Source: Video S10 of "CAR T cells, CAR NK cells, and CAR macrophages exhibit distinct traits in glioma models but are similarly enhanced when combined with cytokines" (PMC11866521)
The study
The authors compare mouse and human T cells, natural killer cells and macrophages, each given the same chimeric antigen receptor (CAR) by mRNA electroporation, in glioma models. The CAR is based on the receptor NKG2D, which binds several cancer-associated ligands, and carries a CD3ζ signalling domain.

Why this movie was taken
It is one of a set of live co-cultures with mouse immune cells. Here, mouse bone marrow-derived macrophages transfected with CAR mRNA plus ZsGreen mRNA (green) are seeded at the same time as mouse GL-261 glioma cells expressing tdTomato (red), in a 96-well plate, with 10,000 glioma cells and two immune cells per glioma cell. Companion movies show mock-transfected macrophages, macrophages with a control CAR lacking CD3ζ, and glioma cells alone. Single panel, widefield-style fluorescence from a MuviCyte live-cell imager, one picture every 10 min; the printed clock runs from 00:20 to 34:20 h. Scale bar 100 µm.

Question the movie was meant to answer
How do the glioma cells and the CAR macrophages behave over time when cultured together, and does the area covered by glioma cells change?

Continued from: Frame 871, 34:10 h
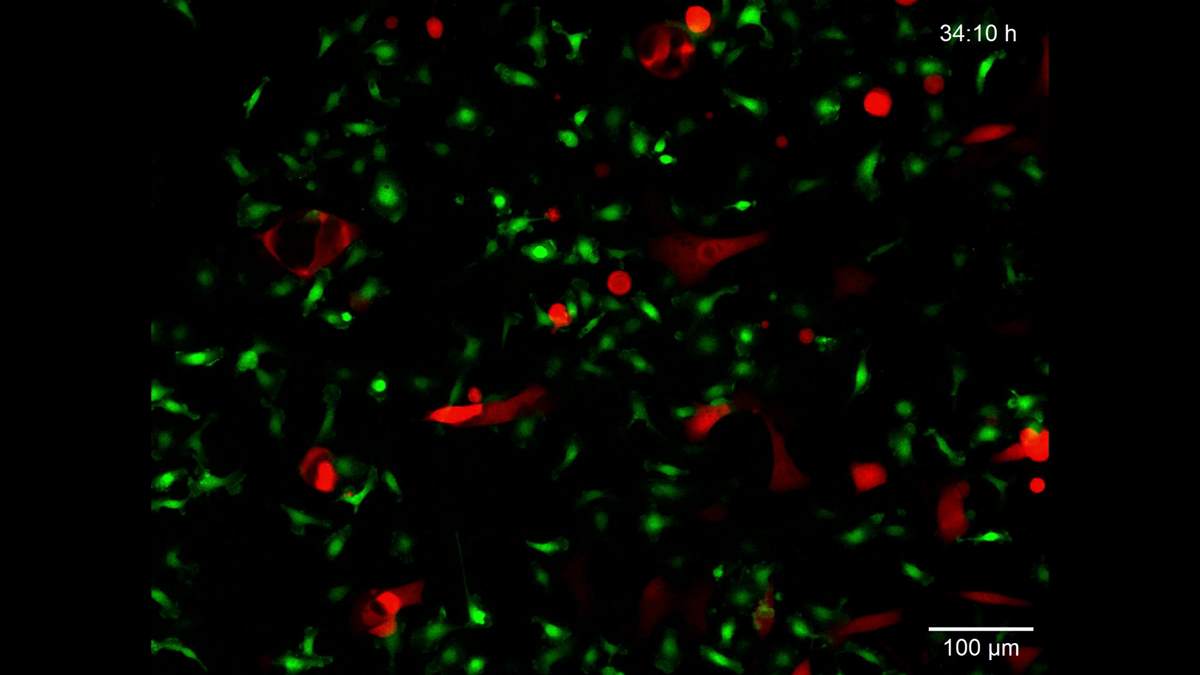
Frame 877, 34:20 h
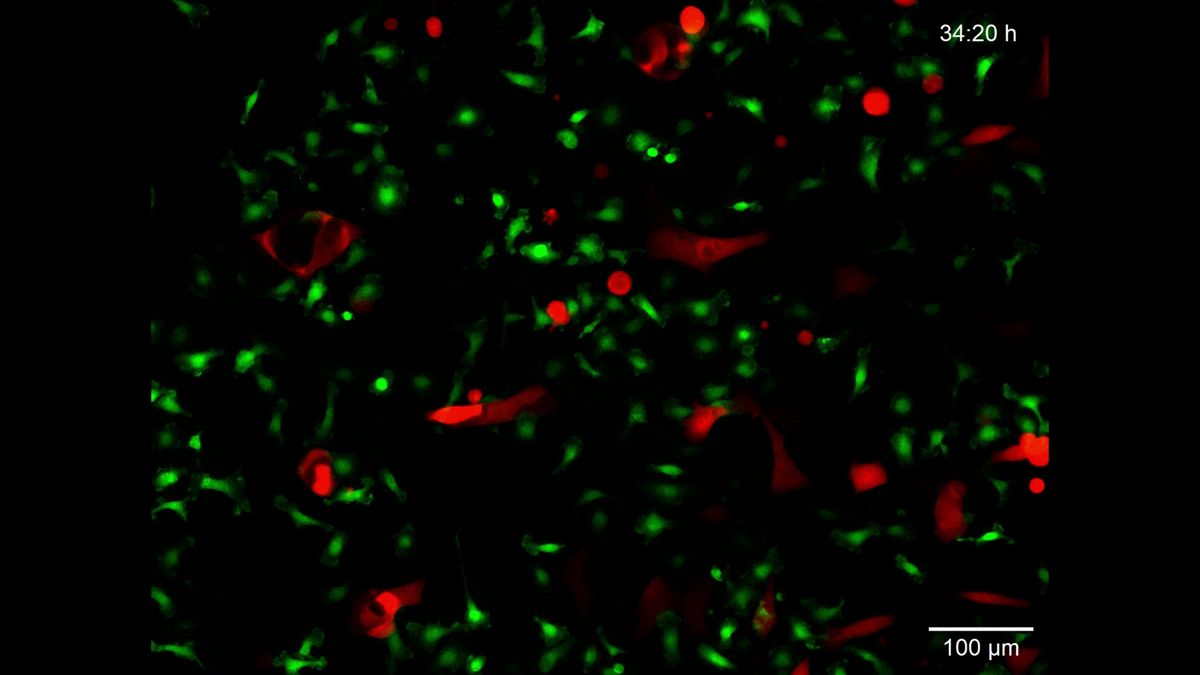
The macrophages remain motile at the end of the movie and remodel far faster than most glioma cells. Within ten minutes, a thin one on the right contracts into a compact body with several short protrusions, and another near the right edge sends a long process to a glioma cluster. Such rapid reshaping fits actomyosin-driven crawling, and some of it occurs away from tumour cells, so it need not be CAR-triggered.

The glioma cells largely hold their shapes: the giant cell keeps its septum and corners, and the recently rounded upper-right cell stays spherical without dividing. The small central tdTomato body, knobbed for several hours, remains so as a neighbouring macrophage's process withdraws, consistent with a dying cell or debris left uneaten. The clasped round cell nearby also persists.

Contact therefore continues to the end without field-wide clearance. tdTomato now covers about 4% of the field against just under 2% at the start, with a similar number of separate bodies, so the gain comes mostly from spreading. Whether the CAR limits that gain still needs the companion movies.

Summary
Macrophages translating CAR and ZsGreen mRNAs meet tdTomato glioma cells that must attach before they can spread. The NKG2D portion should recognise glioma ligands, and in other work CD3ζ signalling can promote engulfment (PMC6008046). The macrophages flatten by 01:10, then search and touch glioma cells. One clearly engulfs a small, dim tdTomato body: its ZsGreen closes around the body at 02:20-02:30, encloses it stably from 04:40, and the tdTomato shrinks until it is gone by 11:20. Contacts with larger glioma cells go differently. Macrophages clasp, stretch against or overlap them, but those followed end with an intact cell or persist; one tethered cell was held from about 09:00 to 17:50, then released.

The glioma cells, almost all round at 00:20, adhere, crawl, retract and re-spread. Paired bodies at 20:30 fit division, and those followed re-spread by about 24:10. Some glioma cells develop large, shifting vacuoles yet persist. One small glioma body is knobbed and probably dying from about 26:30, and one macrophage bursts or dies by 28:50. At 34:20 spread, round and vacuolated glioma cells remain among motile macrophages. Loss of CAR mRNA could contribute to the weak late effect, but it was not measured.

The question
The movie answers both parts. Repeated contact produces one clear engulfment and much reversible gripping, without field-wide clearance or an unambiguous killing of a healthy cell. The area covered by glioma cells rises steadily and roughly doubles, from about 1.8% to 4.2% of the field (1.7 to 2.2 times with stricter cut-offs). Separate tdTomato bodies dip slightly by about 15 h and end near their starting number, so growth in area comes largely from flattening, with some probable division. The companion fields start denser and end near 9%, rising about 3.3 times for glioma cells alone, 3.1 times with mock macrophages and 2.7 times with the CAR lacking CD3ζ. That suggests modest restraint with the full CAR, but each is a single field with a different starting density, so it is not proof.

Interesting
1. A giant glioma cell, about 31 µm across at the start, vacuolates by 06:30, swells to about 45 µm, crumples at 28:30, and is hollow, divided and angular at 34:20. This could be macropinosome or lysosome swelling in a stressed, perhaps polyploid cell. I am fairly sure of the recovery, unsure of the cause. Hollow glioma cells also appear in the glioma-alone movie, so macrophages are not required. Dextran uptake, LAMP1 and DNA labels would test it.

2. Two glioma cells in the lower left at 34:20 show a compact tdTomato body against or inside a ring or hollow. This could be cell-in-cell invasion (entosis), which might also explain apparent mergers. Confidence is low, because stacking looks alike. Confocal imaging, two glioma colours and ROCK inhibition would test it.

3. One macrophage swallows and degrades a dim body of about 12 µm, while another, stretched beyond 100 µm, stays on one larger glioma cell for nearly nine hours without eating it. Engulfment may be limited to small or already damaged targets. Macrophages carrying the CAR without CD3ζ also enclose and shrink tdTomato bodies in their movie, so this meal need not depend on CD3ζ signalling. I am confident of both events, not of the mechanism. NKG2D blockade, CD47 blockade, a death dye and a pH-sensitive target dye would test it.

